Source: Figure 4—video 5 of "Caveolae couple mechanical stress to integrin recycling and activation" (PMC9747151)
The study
The authors use mouse embryonic fibroblasts (MEFs) with or without caveolin-1, a protein needed to form caveolae (small plasma membrane invaginations), to ask how caveolae and integrins interact when cells are mechanically stressed. Methods include magnetic tweezers, adhesion and trafficking assays, and live imaging.

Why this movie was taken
It shows a wild type (Cav1WT) MEF expressing β1-integrin fused to GFP (green), during hypoosmotic treatment (DMEM diluted 1:20; the methods describe dilution with distilled water), used to change plasma membrane tension. Per the caption, it is the cell of Figure 4—video 3, filmed there before treatment. Imaging is TIRF microscopy (100x objective, 488 nm excitation, nominal penetration depth 100 nm), so only GFP at or very near the membrane facing the coverslip is seen. Single panel, one channel. The methods give 300 ms per frame; the file seems to repeat frames, so real playback timing is unsure. No clock or scale bar is visible in the frames supplied.

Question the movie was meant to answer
How does the β1-integrin-GFP signal in the TIRF plane behave over time during hypoosmotic treatment?

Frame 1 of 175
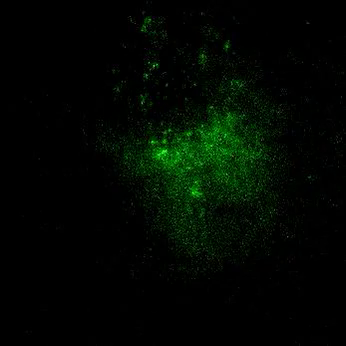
This fibroblast holds its substrate through β1-integrin, which pairs with an α subunit, binds matrix outside the cell and connects to actin through adaptors such as talin. In fibroblasts generally, integrins cluster in adhesions, diffuse in the membrane between them, and cycle through endosomes by endocytosis and recycling. This cell also has caveolin-1, so it can build caveolae, which in other work flatten as membrane tension rises and release spare membrane. The 1:20 dilution should drive water into the cell, swelling it and stretching the membrane; the test is whether that load changes how much β1-integrin sits at the ventral surface, and where.

Treatment is already under way, so this frame is not a resting baseline. β1-integrin-GFP is spread diffusely under the central cell body, with a few brighter concentrations within it and separate small patches beyond it on one side. The outlying patches are probably adhesions near the cell edge; the central spots could be integrin clusters or endosomes lying just above the membrane. The haze probably combines unclustered surface integrin with nearby intracellular pools. Since TIRF sees only the zone near the glass, dark areas may be integrin-poor or simply lifted away from it, and one frame cannot show trafficking.

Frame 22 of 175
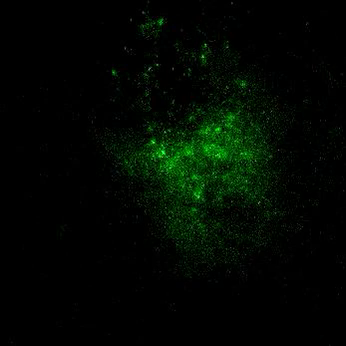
Β1-integrin under the central cell body is becoming less evenly spread. Early in the interval it was mostly haze with two main concentrations; from about frame 15 several further patches stand out, and those between the two original sites and toward the outlying adhesions can still be recognised at frame 22. The original concentrations persist, though the brightest has lost its compact shape. This could be endosomes carrying β1-integrin into the zone near the glass, integrin clustering in the ventral membrane, or swelling that presses parts of the cell closer to the substrate. No individual carrier can be followed, so exocytosis is not shown.

Some outlying patches have faded, including the one closest to the cell body, while others hold their positions. The cell therefore keeps part of its peripheral attachment; the fading could mean integrin loss or local lifting. The central footprint is nearly unchanged, so there is no clear sign of spreading or wholesale detachment.

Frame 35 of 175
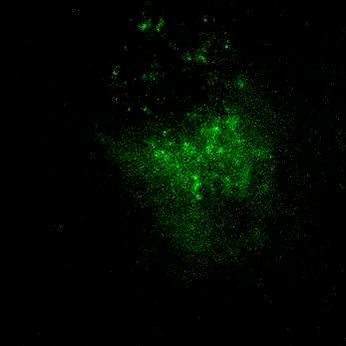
Β1-integrin keeps rearranging in place beneath the cell body, while the amount seen near the glass creeps up by about 2% in this interval, too little to call delivery. The concentration on one flank brightens around frame 26 and then breaks into weaker spots, its inner neighbour becomes compact by frame 31, and the spot farther back stretches into a short, beaded streak by frame 35. Adhesions in spread fibroblasts usually last minutes, so such quick reshaping, if playback is near the nominal rate, fits mobile endosomes or tubules near the glass better than stable adhesions. A fluctuating membrane-to-glass gap could also contribute, and the sparse signal makes small shape changes uncertain.

The outlying region now shows somewhat more distinct patches, including small ones nearer the cell body, and its signal rises about 10%, so the fading noted earlier was not a progressive loss of peripheral integrin. Local re-contact with the glass, clustering or carrier arrival could each explain this. The central footprint barely changes, so any swelling has not visibly widened or detached the ventral surface.

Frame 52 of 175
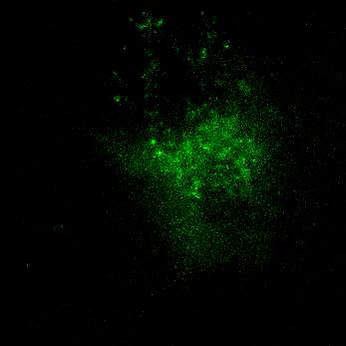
Β1-integrin under the central body keeps shifting between neighbouring pools, with about as much clustering at the end as at frame 35, while the ventral signal edges up by about 3%. The inner concentrations are still strong at frame 39, where one peaks, then weaken by 52, and the beaded streak behind them becomes shorter and dimmer. The flank moves the opposite way: it brightens from frame 43 and ends as two compact spots. Integrin clusters loosening and forming in the membrane, or endosomes leaving and entering the evanescent zone, could all produce this; no carrier is tracked, so none is established. Each image is held for four or five frames, so only about four real steps are seen and the speed of turnover remains uncertain.

Beyond the body, the outlying patches are at their brightest around frames 39 to 43, then fall back by about 13% by 48 to 52 while keeping their approximate sites. A loose row of faint spots lies between them and the flank. Persistence fits continued attachment, while the flare and quick fall make stable adhesions alone a weaker explanation. The footprint shows no clear spreading or retraction.

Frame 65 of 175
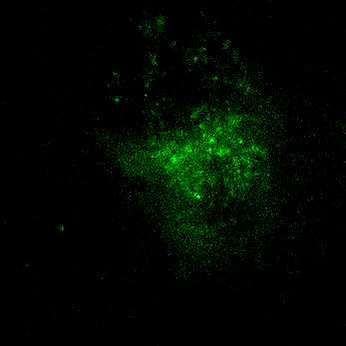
Β1-integrin stays gathered in pools under the central body, and the strongest pools again change places. Two inner concentrations stand out by frame 56 and keep nearly the same sites through frame 65, while the rear streak condenses into one compact spot. This persistence suggests locally retained integrin, perhaps in clusters or slow endosomes; a varying membrane-to-glass gap could also hide and reveal the same pools.

The flank is more changeable: its two spots are gone by frame 56, and a broader concentration forms slightly farther inward by frame 61. Whether the same integrin moved there cannot be told.

Beyond the body, one patch brightens at frame 56 and then breaks up, and the farthest becomes dimmer and more diffuse, yet integrin remains in both areas. A compact, isolated spot well outside the visible footprint, only faint and intermittent before, is bright from frame 60; it could be integrin under a thin protrusion or in a membrane fragment on the glass. The footprint holds, and the ventral signal changes by only about 1% here, so local redistribution dominates.

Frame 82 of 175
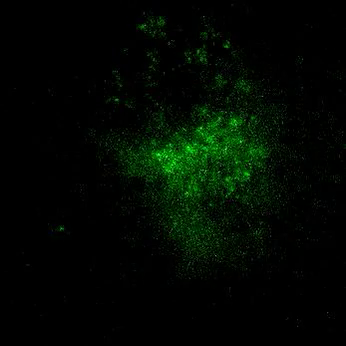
Β1-integrin continues to reorganise locally beneath the cell body, without a net gain or loss at the ventral surface in this interval. The rear spot lengthens into a curved streak by frame 71, shortens into a broader patch by 73 and is largely dispersed by 82. A tubular endosome passing near the glass could do this, as could a cluster that stretches and breaks up, but no pinching or fusion is resolved.

The flank pool alternates between outer and inner foci, so the inward shift at frame 61 was probably not sustained transport. The inner pools part ways: the pair still stands out at 73 and fades only by 82, while another, nearer the flank, holds its site and slowly strengthens to 82. Some pools are therefore retained while neighbours disperse. On the opposite side, patches become distinct by 79 and remain at 82, suggesting new local clustering, carrier arrival or closer membrane contact.

Outlying patches split and broaden but keep their general sites, consistent with continued peripheral attachment. The footprint still shows no clear swelling-driven spreading or retraction.

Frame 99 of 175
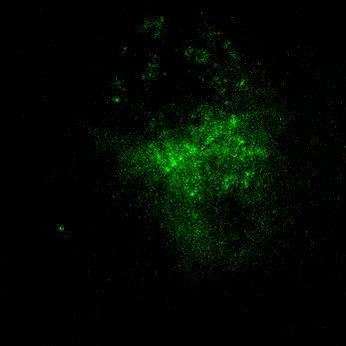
Β1-integrin under the cell body keeps returning to a few preferred sites, so this interval looks more like fluctuation around retained pools than net delivery or removal. One inner concentration is compact from frame 88 to 96, then blends into its surroundings by 99. The rear pool, which I called largely dispersed at 82, re-forms as a small spot at 91, broadens at 96 and is compact again at 99, so that dispersal was not lasting loss. Recurrence favours integrin held at local sites, or endosomes lingering there, over one-way trafficking; a changing gap to the glass or sparse signal could mimic it.

On the opposite side, one focus sharpens at 91 and has weakened into a loose group by 99, while its neighbourhood stays integrin-rich. Outlying patches keep their general sites, and one small patch becomes more compact. With the footprint still holding, peripheral attachment probably persists under the osmotic load.

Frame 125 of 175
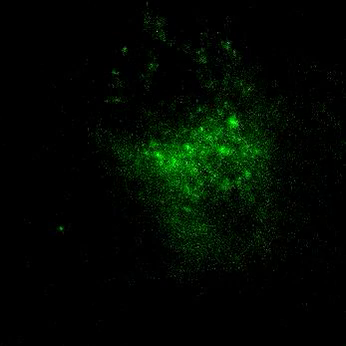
Β1-integrin under the cell body is gathering into a few discrete foci, several of which stay in place for much of this interval. The focus on the margin facing the outlying patches keeps its site from frame 99 and is compact and bright by 125. Two inner concentrations, clear by 108, also hold their positions, though they are weaker by 125, while another focus between them and the far side becomes compact by 121 to 125. This strengthens the case for locally retained integrin, either in ventral clusters or in slow endosomes near the glass; TIRF alone cannot separate these. The rear spot is the exception, blurring after 103 and merging into haze.

The outlying patches dim by about a tenth overall, and the one nearest the body loses its compact focus by 112, although a small farther one sharpens. Integrin dispersal or local lifting could explain this; bleaching alone fits poorly, because the signal under the body does not fall over the same interval. With the footprint and the ventral signal both steady, wholesale detachment is unlikely.

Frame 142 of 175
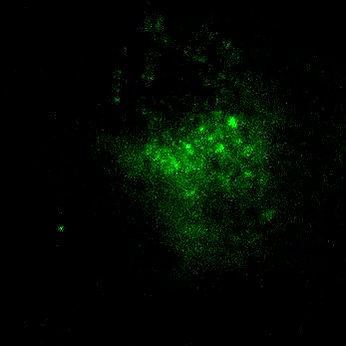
Β1-integrin remains held at a few sites under the cell body, with one pool now outlasting its neighbours, and the ventral signal rises about 4% to its highest level so far. The focus at the margin facing the outlying patches keeps its position from frame 125, loosens slightly at 133 and is compact and bright at 142. Such persistence fits a ventral integrin cluster or a tethered endosome better than a passing carrier.

Nearby pools are less steady. The focus farther inside blurs at 131 but is compact again by 142, while one beside the margin focus condenses by 133, elongates at 139 and shrinks to a small spot. Clusters loosening and re-forming, endosomes changing shape, or a varying gap to the glass could each do this. A faint new patch near the rear edge at 142 is too brief to call delivery.

Outlying patches weaken by roughly another tenth and keep changing shape near their old sites, so some peripheral contact probably persists. The footprint holds. The rise beneath the body could be integrin arriving at the surface or membrane settling closer to the glass, and the movie cannot separate these.

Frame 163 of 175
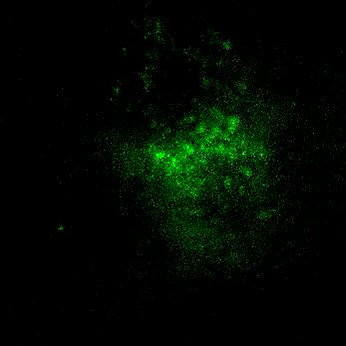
Β1-integrin is still held at recurring sites under the cell body, but its strongest concentration shifts from the margin toward the flank. The margin focus stays put and is compact through frame 149, then loosens from about 156 into a broader patch that is about 20% dimmer by 163. Meanwhile the flank pool blurs at 153 and gathers into compact foci by 159 to 163. Nothing is seen travelling between them, so separate local changes in clustering, endosome position or distance from the glass are more likely than direct transfer. The margin pool therefore lost signal as well as shape, whether by integrin leaving or by the membrane lifting slightly.

The faint rear-edge patch I called too brief at frame 142 remains recognisable at 163, so it marks a lasting, though weak, local pool.

The outlying region loses contacts: two long-standing patches, one in its middle and one on its outer flank, are gone by about 155, while one far patch becomes more compact from 149 onward. Losing some sites and keeping others fits partial loosening of peripheral attachment or local lifting. In other cells, hypotonic swelling lowers traction on the substrate [PMC10579240], which would fit but is not measured here. The footprint holds, and the ventral signal eases back by about 2%.

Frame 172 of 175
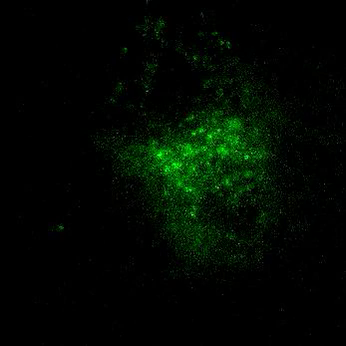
Β1-integrin under the cell body is reshuffled among foci whose overall number does not clearly change, and the ventral signal stays level. Frames 163 and 165 look identical, and only two new images follow. The flank's bright spots loosen by 169, and by 172 its pool holds one focus near the old site with smaller ones trailing rearward. A spot behind them appears at 169 and is sharper at 172. Clusters breaking up and re-forming, or endosomes entering the evanescent zone, could explain this; no carrier is seen moving along the row.

The margin focus keeps its site but continues to fade, while an inner pool condenses by 172. The rear-edge patch is weaker than at 163 but still recognisable. Outlying patches fragment further but keep their general areas, consistent with some continued attachment.

Late in the movie, integrin is still being locally reshuffled within a stable footprint, and the signal under the body stands about 15% above its level at frame 1. Whether osmotic load drives that rise cannot be read from this cell alone.

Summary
In fibroblasts generally, β1-integrin links matrix to actin at adhesions, diffuses between them and cycles through endosomes. Hypoosmotic dilution should swell the cell and load its membrane, and in other cells caveolae flatten or disperse under this load [PMC5552771, PMC11509677]; neither swelling nor tension nor caveolae is measured here. At frame 1, β1-integrin-GFP lies mostly as haze under the cell body, with two main concentrations and separate outlying patches. More foci stand out by about frame 26, after which their number changes little. The signal under the body climbs by about 15% from start to end, peaking at 138 to 142. A margin focus grows to 142, then fades by 172. The outlying patches brighten to frames 39 to 43, dim from about 112, and two are gone by 155, though others keep their sites. Pools often blur and re-form in place, favouring local retention over one-way transport. The footprint is stable. The file holds only 41 distinct images, each shown for four or five frames, so at 300 ms per image it spans about 12 s.

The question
The movie answers this partly. During hypoosmotic treatment, β1-integrin stays in the TIRF plane, is reorganised locally and shows a modest net rise: about 14% under the body between the first and last eight images, larger in the brightest foci (about 19%) than in the dim haze between them (about 6%). Over the same span the outlying region loses about 13%. In Figure 4—video 3, this cell before treatment lost about a third of its signal over 39 images, as bleaching would do, so the rise is not the usual trend. Its last image, however, jumps about 1.6-fold, so focus or illumination may change between recordings. The second treated cell (Figure 4—video 6) does not repeat the rise: it loses about a quarter, against under a tenth before treatment. I see no spreading or wholesale detachment of the footprint. Treatment had already begun at frame 1, so an earlier response could be missed. Trafficking, clustering and membrane height remain unseparated, and two cells with opposite trends cannot show what hypoosmosis does to β1-integrin level.

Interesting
1. β1-integrin foci recur at preferred sites. The fine pattern under the body keeps roughly half of its image-to-image similarity across 30 images, against about 60% in the same cell before treatment, so retention is not special to treatment. In both cells the pattern decays somewhat faster during treatment, but this cell's treated images are about twice as noisy. I am fairly sure of recurrence, unsure of mechanism or of the speed difference. Test with talin or paxillin plus endosome markers, and pHluorin-tagged β1-integrin, which has shown single exocytic events in live fibroblasts [PMC5603536].

2. Signal under the body rises while outlying patches weaken. Integrin may gather centrally as peripheral contacts loosen, or the membrane may settle in one region and lift in another. Bleaching alone cannot give a rise. I am fairly sure of the opposite trends, unsure of the cause. Test with a membrane dye for height, photoactivated integrin to detect transfer, and Cav1-deficient cells.

3. An isolated spot outside the visible footprint, absent at frame 1, is faint and intermittent from about 13 and steady from 60 to the end. It could be an adhesion under a thin, otherwise dim protrusion, a shed membrane fragment or debris. Separate spots beside the cell also appear before treatment, so they need not be a response. I am sure it persists, but not that it belongs to this cell. A membrane marker, paxillin and brightfield imaging would tell.

